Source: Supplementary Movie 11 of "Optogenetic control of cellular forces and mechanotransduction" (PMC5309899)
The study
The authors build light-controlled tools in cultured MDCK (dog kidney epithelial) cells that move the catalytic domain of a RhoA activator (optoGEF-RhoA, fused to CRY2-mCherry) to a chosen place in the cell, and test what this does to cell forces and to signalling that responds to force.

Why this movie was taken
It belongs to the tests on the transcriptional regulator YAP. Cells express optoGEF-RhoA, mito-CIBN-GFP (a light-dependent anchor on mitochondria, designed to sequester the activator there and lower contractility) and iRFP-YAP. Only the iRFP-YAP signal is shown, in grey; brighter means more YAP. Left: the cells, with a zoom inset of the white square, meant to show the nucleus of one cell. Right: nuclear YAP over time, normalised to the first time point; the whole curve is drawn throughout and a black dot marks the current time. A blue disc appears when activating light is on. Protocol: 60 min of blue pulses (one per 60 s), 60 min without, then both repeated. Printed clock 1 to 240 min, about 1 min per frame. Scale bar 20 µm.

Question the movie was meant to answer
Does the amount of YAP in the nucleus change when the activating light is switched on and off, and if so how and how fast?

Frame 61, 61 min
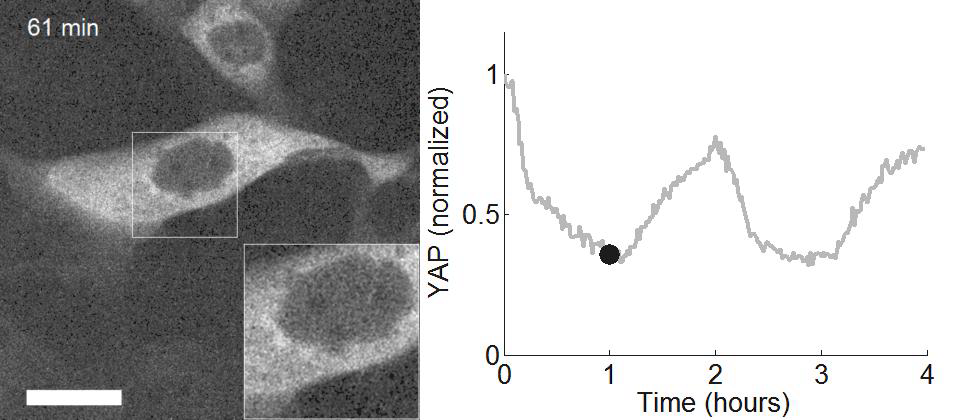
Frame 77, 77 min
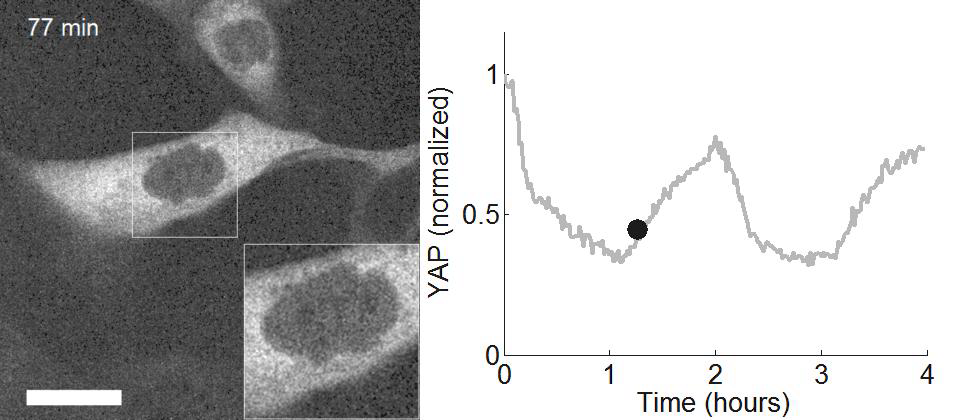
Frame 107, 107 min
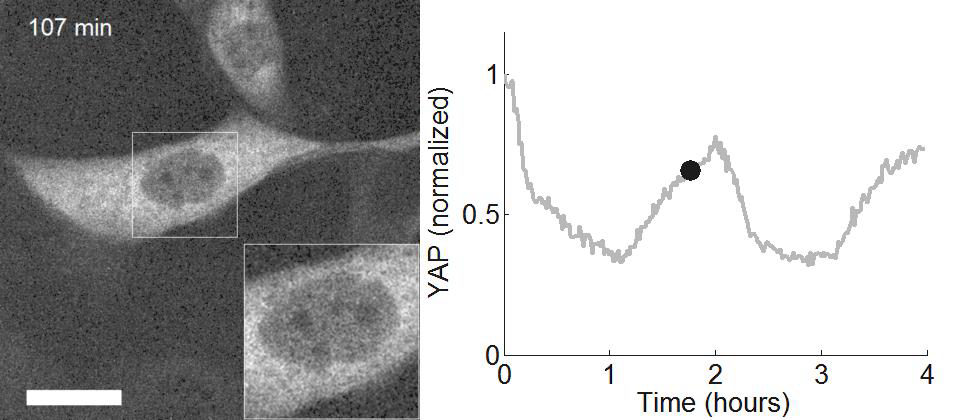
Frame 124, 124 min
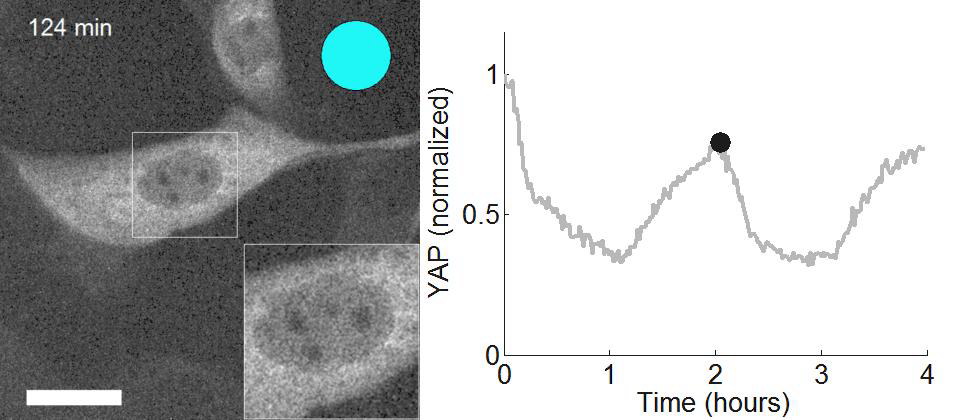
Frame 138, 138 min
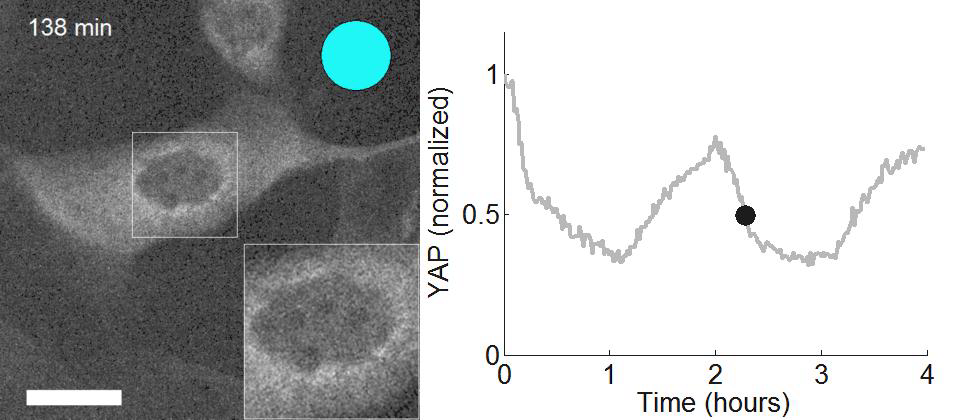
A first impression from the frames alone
Nuclear YAP ignores the end of light for 8-12 minutes, longer than the delay before loss. Seen: after light-off near 61 min, nuclear YAP stays flat or drifts slightly lower (about 0.33-0.37) for 11-12 min. After the second light-off it holds near 0.35 for about 8 min. Loss begins about 5-8 min after light-on, and the first fall is about four times steeper than the first return. Known: CRY2 takes minutes to revert in darkness, so part of the lag is the tool. Inference: the remainder may be time to rebuild contractile actin and adhesions, or a threshold of tension or phosphatase activity before YAP is retained. The second lag is shorter despite a longer stay at the floor, which argues against a clock set by time spent without RhoA activity.

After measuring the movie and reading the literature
Nuclear YAP waits after light stops
In one cell, after both of two light switch-offs, nuclear YAP stayed low for about 7-8 minutes before climbing back; slow release of the light-controlled protein and gradual recovery of tension could account for the wait, but this was not tested in the same cell.

The test this explanation most needs, activator position and YAP in the same cell, cannot be run: the movie shows only YAP. What is seen is a lag in one cell at 2 of 2 light-offs. Its cause is inferred.

Reading the moving dot and measuring the nucleus separately (r = 0.98), I find YAP return starting 7.25-7.75 and 7.0-8.0 min after the two switches (95% about 5.5-9.5). The first reader's longer first lag comes from a flat baseline; the signal was still declining. The two lags cannot be told apart, so the argument that a shorter second lag speaks against a clock falls. Loss starts about 3 min after light-on in the plotted curve, but at the second light-on it is 5-7 min with a flat baseline and 7.5 min by N/C. 'Return later than loss' is therefore model-dependent. The fourfold steeper fall holds in 1 of 2 cycles.

Slow tool release is the leading account. Capture takes under 10 s and release about 5 min; mitochondrial contrast is half gone near 165 s in one field of Movie 2, and Fig. 1g shows longer release. A chain of release, tension recovery and gradual YAP exchange yields 4.4-8.6 min with the Fig. 1 kinetics, without a threshold, but only 0.25-4.6 min with Movie 2 kinetics. In Movie 10 (one nucleus) YAP also waits, 6.75-7.0 min, after light-off, although there it falls. Its light-on lags, 3.75-6.0 min, overlap that value, so Movie 10 does not show that light-off is specially slow.

Other measurements point downstream of the tool. Mean traction rises almost at once after long illumination (Fig. 2j), vinculin contrast turns within a minute, and this cell retracts within 2-6 min, all before nuclear YAP climbs. N/C dips further during the wait. Gradual filling of the nucleus, a shape effect or a real extra step would fit.

The paper displays the lag only in the movie graph; Fig. 5h samples about every 15 min and cannot resolve it. In Fig. 5f two cells begin losing YAP about 4-11 min after light-on, so no general ordering of loss and return should be claimed.

Verdict: a real lag in one cell, most likely tool release plus sequential mechanics (about 60%), new only in detail.

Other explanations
A. A further step between restored tension and nuclear YAP (threshold, adhesion rebuilding, phosphatase). FOR: retraction precedes return; during the wait perinuclear signal rises (107 to 115; 81 to 92) and N/C dips (0.233 to 0.191; 0.275 to 0.240); traction recovers early. AGAINST: threshold-free chain reaches 7.5 min with one published release curve. About 20%. Untested.

B. Shape or focus change acting on raw nuclear intensity. FOR: the plotted value is nuclear intensity, not a ratio; N/C onsets are later (9.25-9.75 min return, 7.5 min second loss); cytoplasm brightness shifts at switches. AGAINST: the lag is present in both intensity and ratio. It can shift onsets by minutes. About 15% as a major contributor.

C. Bleaching. Unlikely: signal recovers in the dark, and CRY2-mCherry controls are flat over 20 min (Fig. 5g).

D. Cell-to-cell variation. Does not create the lag, but two of two mito-anchor cells in Fig. 5f begin losing YAP about 4-11 min after light-on, overlapping this cell's return lag. 'Return is later than loss' should not be generalised. About 5% that it leaves no lag in typical cells.

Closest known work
Nearest: PMC5309899 (source; opened). Same construct and cells; reports slow release after light-off and plots reversible nuclear YAP. Left as new: only the minute-scale onset of return in one cell, which the movie graph already displays.

PMC7486942 (passages opened): live native YAP, fast exodus and re-entry over 0.5-2 h, induced among others by contractility changes. Same: reversible exit and return linked to actomyosin. Differs: not optogenetic; no minute-scale lag in the passages read.

Seen in search results only, not opened: PMC5477492 (optogenetic RhoA and traction), PMC13248771 (softening gels, early YAP/TAZ threshold on loss), PMC10393062 (opto-RhoGEFs), PMC8897400 (Importin-7 and YAP import). The search was small (six returned searches), so absence from print is not established.

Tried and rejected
Went against my reading: Movie 10 light-on lags overlap its light-off lag; Movie 2 kinetics are too fast in the simulation; early traction, adhesion and area changes; N/C loss lag of 7.5 min at light-on 2.

Went against the first reader: the 11-12 min lag and shorter second lag do not survive fitting the pre-switch slope; fourfold steepness in 1 of 2 cycles.

Failed or unreliable: threshold segmentation leaked, replaced by ellipse fits; first Movie 10 fit crashed on a missing dot, repeated; neighbour nuclei gave no output; broken-stick fits to cytoplasmic brightness and nuclear area gave scattered turning points, -8 to +18 min, and are not used for timing; Movie 6 summed intensity gave no meaningful turning point. Area is threshold-based; brightening would enlarge it, so the shrinkage is unlikely to be a brightness effect.

